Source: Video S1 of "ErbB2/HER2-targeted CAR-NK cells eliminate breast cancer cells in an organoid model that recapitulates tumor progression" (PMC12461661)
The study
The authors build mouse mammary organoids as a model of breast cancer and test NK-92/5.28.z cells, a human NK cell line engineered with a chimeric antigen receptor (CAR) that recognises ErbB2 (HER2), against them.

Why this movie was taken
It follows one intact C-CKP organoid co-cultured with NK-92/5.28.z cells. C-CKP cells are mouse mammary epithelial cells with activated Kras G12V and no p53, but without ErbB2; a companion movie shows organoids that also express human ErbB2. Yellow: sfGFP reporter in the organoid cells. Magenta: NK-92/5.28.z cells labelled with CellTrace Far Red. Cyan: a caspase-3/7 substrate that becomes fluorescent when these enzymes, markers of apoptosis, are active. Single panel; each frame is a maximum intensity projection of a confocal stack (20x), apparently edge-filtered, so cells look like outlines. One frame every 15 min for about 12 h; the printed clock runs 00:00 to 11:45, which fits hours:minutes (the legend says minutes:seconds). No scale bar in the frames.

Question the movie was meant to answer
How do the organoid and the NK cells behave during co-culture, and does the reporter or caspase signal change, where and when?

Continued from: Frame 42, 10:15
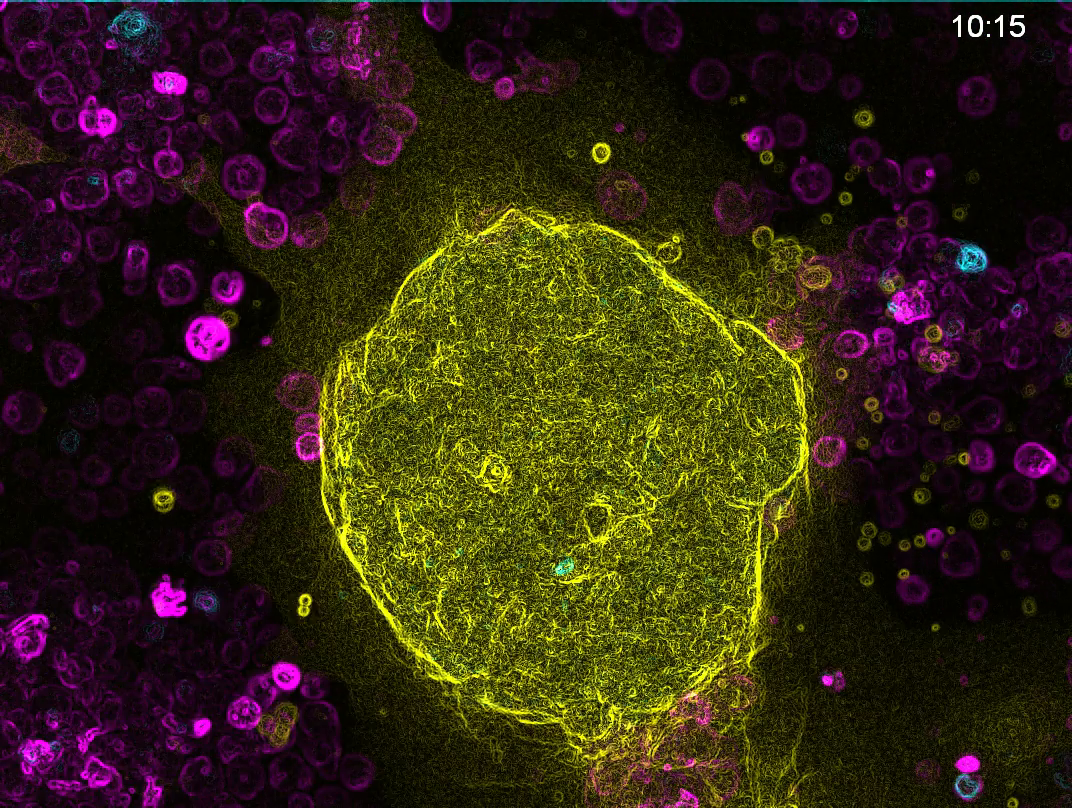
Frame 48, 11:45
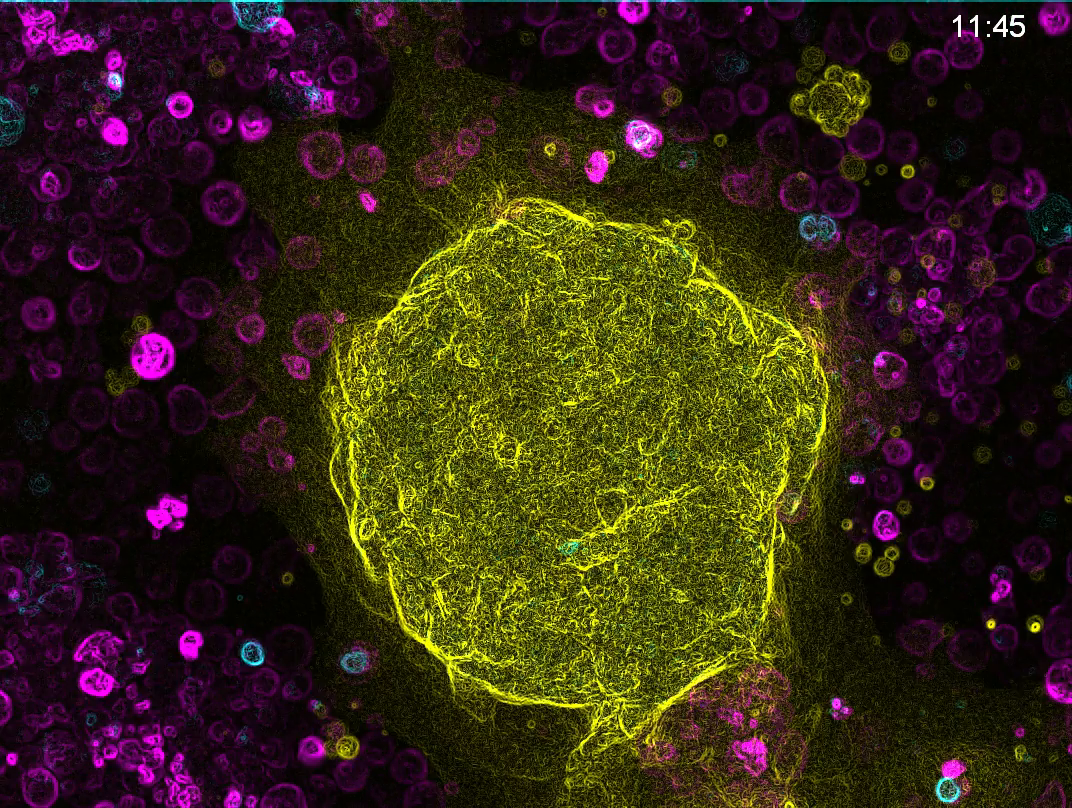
The epithelium ends the 12 hours alive as a body, still spreading and remodelling under a persistent NK presence. Its sfGFP-positive sheet fills the concave gap on the upper left flank, while its lower left margin becomes a sharp arc by 11:15. Fine fibres radiate from the upper border, the left contour splits into two strands and the right flank bulges outward, probably through protrusion opposed by actomyosin tension. The main outline now covers about half again its starting area, but its widening has nearly stopped. The far-left strip is lost after 10:15, so its connection to the sheet stays unresolved.

NK bodies at the left rim leave it around 11:15 without a breach or local caspase-3/7. The lower-right NK cluster holds throughout, and so does the single NK cell lodged in the right flank, where it has now sat for more than four hours, both without visible injury to the epithelium. The lower interior caspase focus persists, then dims without spreading.

A blebbed sfGFP body appears among NK cells at the upper right by 10:45 and remains caspase-negative. It is probably a shed, dying cell, but its detachment was not seen. Caspase stays mostly in probable NK cells. Without ErbB2, killing here looks limited, though caspase-independent losses may be missed, and no NK-free control is shown.

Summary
The system pits crawling NK-92/5.28.z cells against an epithelium lacking the CAR's target, so only CAR-independent recognition could trigger attack. NK cells overlap the organoid's rim at 00:00 and crowd around it from about 01:00 to 03:30. Some contacts outlast brief sampling (01:45, 05:00), and one NK cell sits lodged in the right flank from about 07:15 to 11:45, yet no breach follows. Faint internal caspase foci rise from about 03:15 to 04:00, then stay sparse, probably isolated epithelial deaths. sfGFP-positive blebbed bodies leave the edge around 04:15–04:30 and 07:30–08:15, and the rim stays continuous. Another lies farther out from 10:45.

Meanwhile a faint sfGFP-positive skirt, visible by 02:45, grows into what is almost certainly a thin migrating sheet with concave edges and fibres (05:00, 07:30, 11:45). The main outline widens steadily, mostly between 04:30 and 07:30, and ends covering about half again its starting area, through flattening, growth or swelling. As the sheet advances, NK cells thin out beside the organoid from about 04:00; they clump farther away, where caspase appears increasingly among them, most clearly in the last two hours.

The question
The movie answers well for this organoid: it survives 12 hours as a cohesive, sfGFP-bright body, larger at the end, with only sparse internal caspase. NK cells move actively and touch it, but long contacts precede no local epithelial caspase or breach. The reporter changes mainly outward, as the skirt spreads and a few bodies are shed. Caspase rises mostly in cells without visible sfGFP, probably NK cells.

The companion ErbB2-positive organoid behaves very differently: its border breaks into dozens of loose sfGFP bodies within 45 minutes, and caspase signal then climbs for hours. The contrast fits killing that needs the CAR's antigen, as in rhabdomyosarcoma, where parental NK-92 cells failed to lyse cells that NK-92/5.28.z killed (PMC8004684). It rests on one organoid of each kind, whose starting shapes also differ. Without an NK-free organoid, the movie cannot show whether NK cells caused the few losses.

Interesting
Caspase-negative shedding: sfGFP-bright bodies bleb and fragment beside an intact rim. At the two sites around 08:00, NK cells touched or lay beside the rim just beforehand. In the ErbB2-positive organoid, too, loose sfGFP bodies appear well before much caspase, so missing caspase does not exclude NK killing; spontaneous extrusion or poor substrate uptake would also fit. I am fairly sure of the shedding, unsure of its cause. Test with a membrane-integrity dye, a pan-caspase inhibitor, perforin-deficient effectors and NK-free organoids.

Spreading during attack: the skirt and wider outline suggest Kras-active, p53-null cells migrating over a substrate, much as other cell aggregates send out a monolayer on an adhesive surface (PMC5691206). The spreading is clear; its dependence on Kras or NK cells is not tested, and swelling could add to the outline. Test with side views, membrane and actin labels, and Rac or ROCK inhibitors, with and without NK cells.

Effector displacement and death: from about 05:00, NK signal over the sheet is roughly a fifth of that elsewhere, while caspase-positive effectors increase. The sheet may displace NK cells or offer poor adhesion, and NK cells may deteriorate in culture. Confidence is moderate for the pattern, since sfGFP beneath could mask dim NK cells, and low for the cause. Test by tracking NK cells alone, with organoids, and in organoid-conditioned medium.

